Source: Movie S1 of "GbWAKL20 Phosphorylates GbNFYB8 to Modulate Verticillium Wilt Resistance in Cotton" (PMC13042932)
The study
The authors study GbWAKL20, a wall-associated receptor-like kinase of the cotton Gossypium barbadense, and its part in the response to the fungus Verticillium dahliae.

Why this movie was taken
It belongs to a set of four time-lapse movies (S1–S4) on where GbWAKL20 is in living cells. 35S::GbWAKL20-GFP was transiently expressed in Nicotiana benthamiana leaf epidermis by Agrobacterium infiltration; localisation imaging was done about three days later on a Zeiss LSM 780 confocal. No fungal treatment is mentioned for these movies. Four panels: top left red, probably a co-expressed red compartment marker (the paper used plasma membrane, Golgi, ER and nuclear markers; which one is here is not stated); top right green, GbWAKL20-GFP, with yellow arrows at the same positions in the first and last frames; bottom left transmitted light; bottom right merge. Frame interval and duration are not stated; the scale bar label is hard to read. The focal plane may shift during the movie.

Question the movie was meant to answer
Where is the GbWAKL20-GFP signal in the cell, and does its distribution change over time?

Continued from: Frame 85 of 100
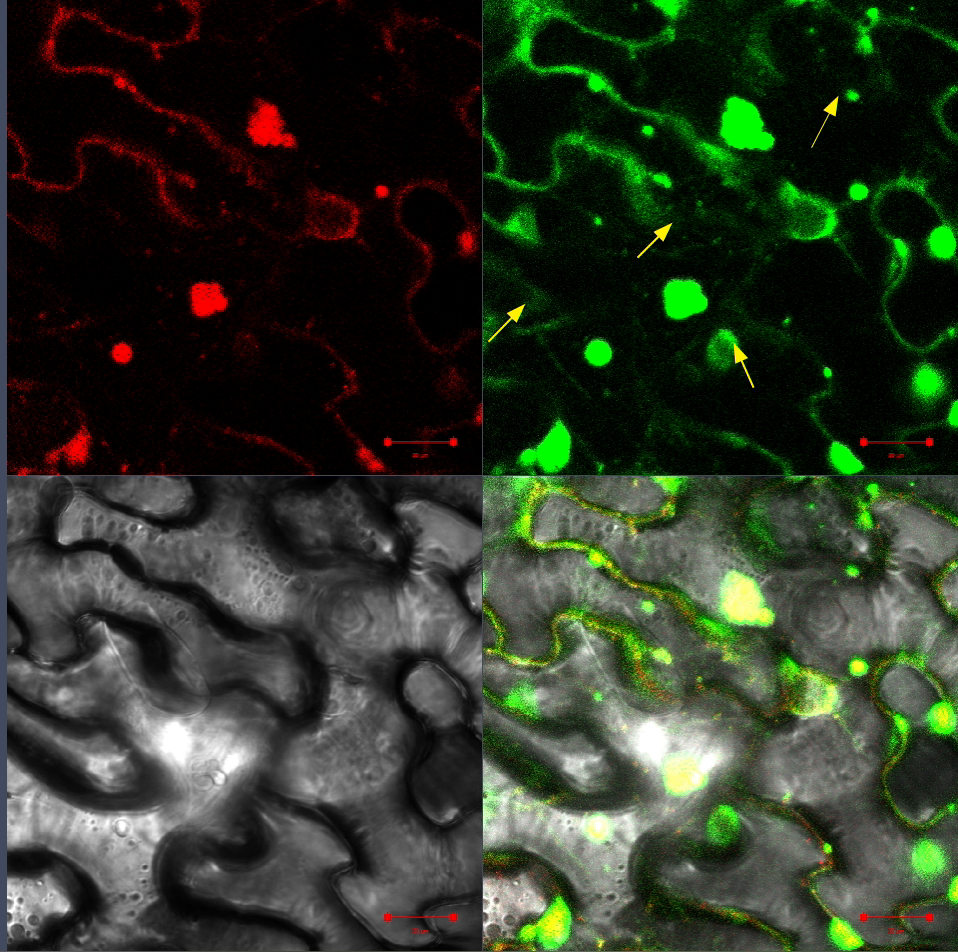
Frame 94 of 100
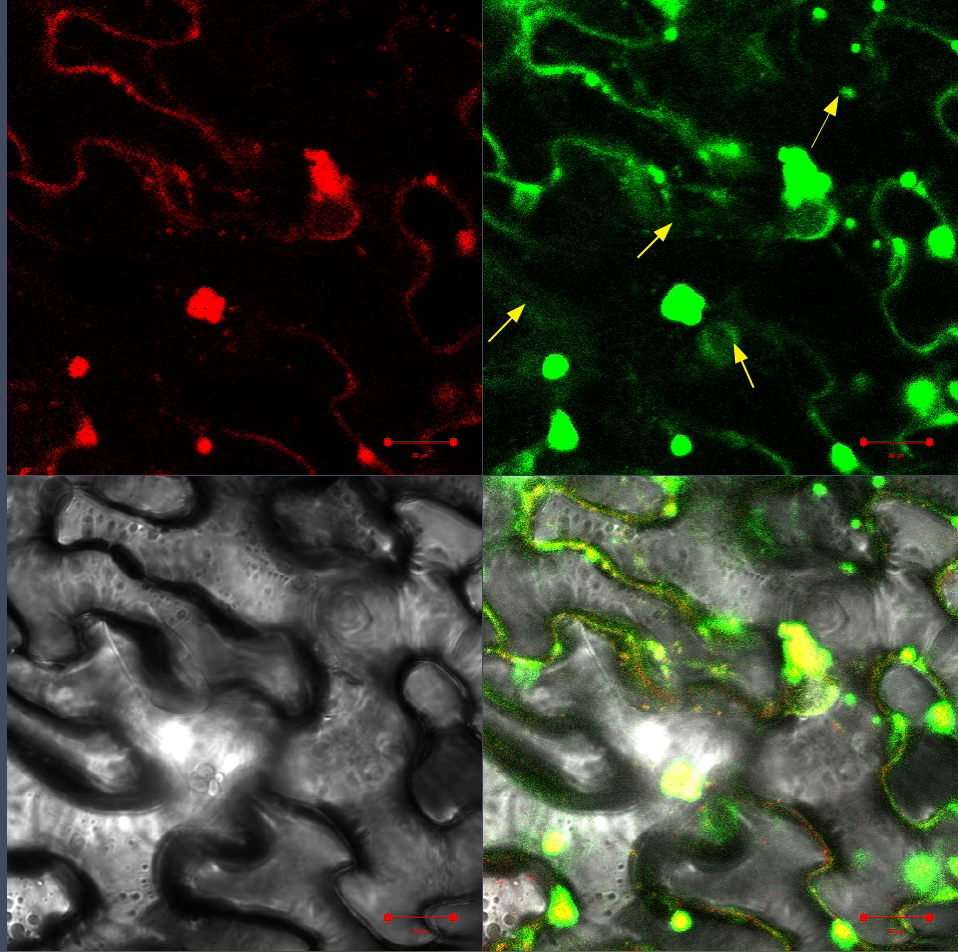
Streaming in the GbWAKL20-GFP cytoplasm now looks stop-and-go, as expected when myosins engage and release actin tracks. In the cell beyond the central lobe, the large lobed body advances about 12 µm between frames 85 and 92, then jumps a further 11 µm to the ring and overlaps its cap by frame 94, with the marker moving too. If the ring is the nuclear rim, and this body is a plastid cluster, organelles are gathering at the nucleus; *Agrobacterium* infiltration is known to favour such plastid clustering in this tissue (PMC4062310). Overlap does not prove fusion. In the middle cell, the round body almost pauses from frame 87 to 91, then moves about 6 µm at a time, while the rosette-like lump shifts only about 1 µm per image. Unequal travel within one field rules out simple stage drift.

The ring's former companion reaches the right-hand cell's margin by frame 87 and slides along it, still discrete. Short strands reappear in the central lobe by frame 94, so that network re-forms. The crescent fades to a dim ring, perhaps by leaving the plane. The upper-left and right-hand margins persist, but the central and left arrow sites stay faint.

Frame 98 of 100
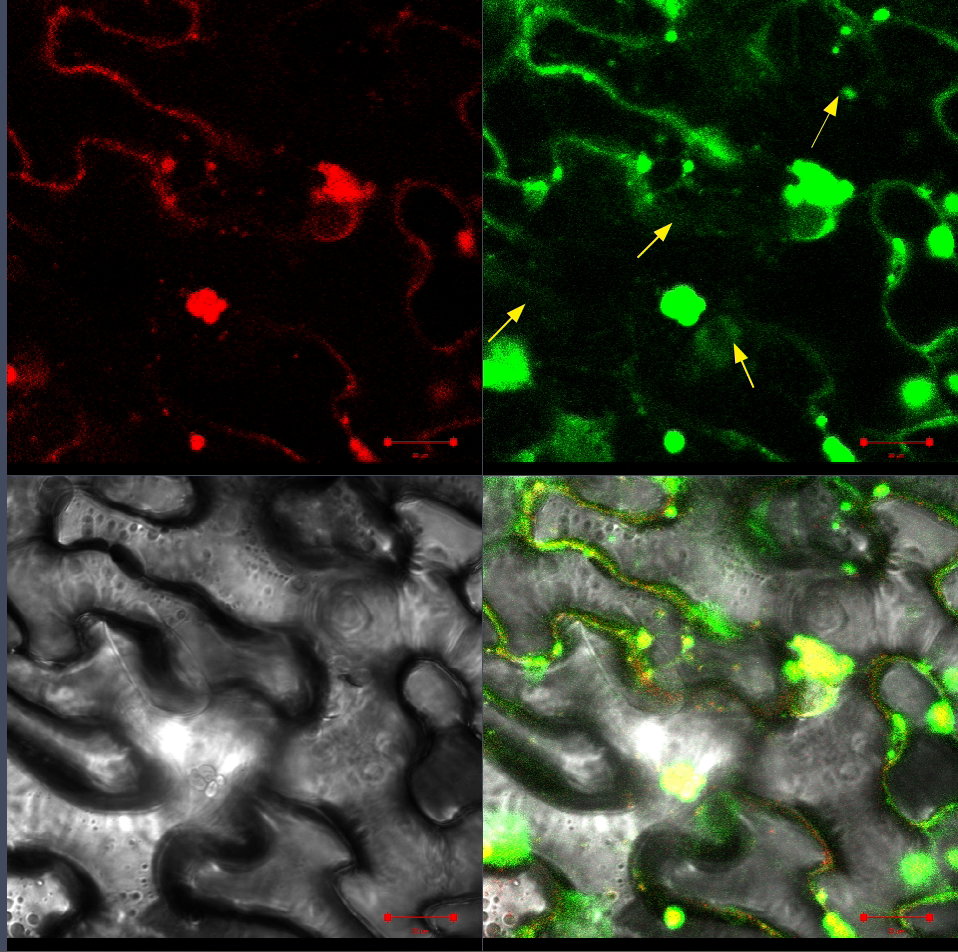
Streaming continues to the end, clearing cytoplasm from part of the middle cell within a few frames while GbWAKL20-GFP stays on the upper-left and right-hand margins. The marker-rich round body surges about 17 µm and reaches the edge of the field by frame 96. A second, marker-poor body appears behind it and follows by frame 98, swollen and blurred, probably by moving in depth. The triangular body near the neighbouring small cell disappears by frame 96, leaving a hazy GFP patch. It may be the second body, swept the same way, or it may have left the plane; either fits better than protein loss. The rosette beside this traffic stays put, perhaps anchored or off the main tracks.

In the cell beyond the central lobe, the lobed body spreads sideways over the ring, whose dimmer centre remains, so the two have not visibly merged. In the central lobe, the short strands give way by frame 98 to two marker-bearing bodies joined by a faint arc, possibly cytoplasm curving around a vacuolar pocket.

Overall, the movie supports a peripheral pool that persists where the cell edge stays in focus, plus a mobile internal one, without visible net transfer between them.

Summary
These leaf pavement cells hold GbWAKL20-GFP in two pools: a peripheral layer along the lobed margins and mobile bodies, spots and strands inside. The probable compartment marker overlaps much of the periphery, but it also rims a rounded body of about 13–14 µm and labels internal strands in similar proportion to the margin. That fits ER, or a membrane protein partly held in ER, better than plasma membrane alone.

The inner pool moves throughout, probably by myosin-driven streaming. In the middle cell, a two-lobed body compacts by frame 9, leaves the crescent by frame 29, stretches to about 20 µm at frame 40 and rounds into a 12 µm rosette by frame 59. In the central lobe, a body slides along the margin from frame 31, returns inward by frame 50 and splits into separate bodies and spots by frame 59. Strands form around frame 79, vanish by frame 85 and reappear by frame 94. In the neighbouring cell, a large body travels to the ring and overlaps its cap by frame 94.

The upper-left and right-hand margins stay labelled to the end, whereas the central and left arrowed margins largely fade by frame 98 and the lower one weakens.

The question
The movie answers partly. GbWAKL20-GFP lies at the cell periphery and in mobile internal structures (frames 1, 37 and 59), but the margin line alone cannot separate plasma membrane from cortical cytoplasm or ER.

Its visible distribution does change. Margin signal at the central and left arrows is present in frame 1, weaker by frame 59 and nearly gone by frame 98; the upper arrow marks a small spot in frames 85 and 98. This could suggest internalisation, but the marker fades at both sites too, other margins keep both signals, and transmitted light brightens and reveals different structures later. Focus drift or tilt is therefore the likelier reading. In companion movies S3 and S4 the margin signal also remains while internal bodies move. No frame shows membrane protein entering an internal body, or a body fusing with the membrane.

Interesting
First, the middle cell's rosette and the large travelling body both match clusters of rounded profiles in transmitted light, roughly 5 µm each in the rosette (frames 79, 85 and 98). They are probably plastids, with chlorophyll adding to the marker channel, but that does not easily explain the strong GFP. A plastid marker, spectral imaging and uninfiltrated leaves would separate reporter from autofluorescence.

Second, GFP bodies differ in marker content: the right-hand cell has marker-poor bodies in frame 37, whereas the rosette carries both signals. They may be different compartments or accumulations of overexpressed protein. The difference is clear, but saturation hides the true GFP level and its meaning is uncertain. Native-promoter expression, unsaturated imaging and Golgi, ER and endosome markers would test it.

Third, the large body travels about 50 µm to the ring between frames 59 and 98, most of it after frame 66. The ring's size, rim and outline in transmitted light make a nucleus likely, though unproven. Plastids cluster around nuclei in *N. benthamiana* epidermis after infiltration with some *Agrobacterium* strains (PMC4062310), so this may be an effect of the assay rather than of GbWAKL20. A nuclear marker, z-stacks, actin inhibition and a free-GFP control would test it.

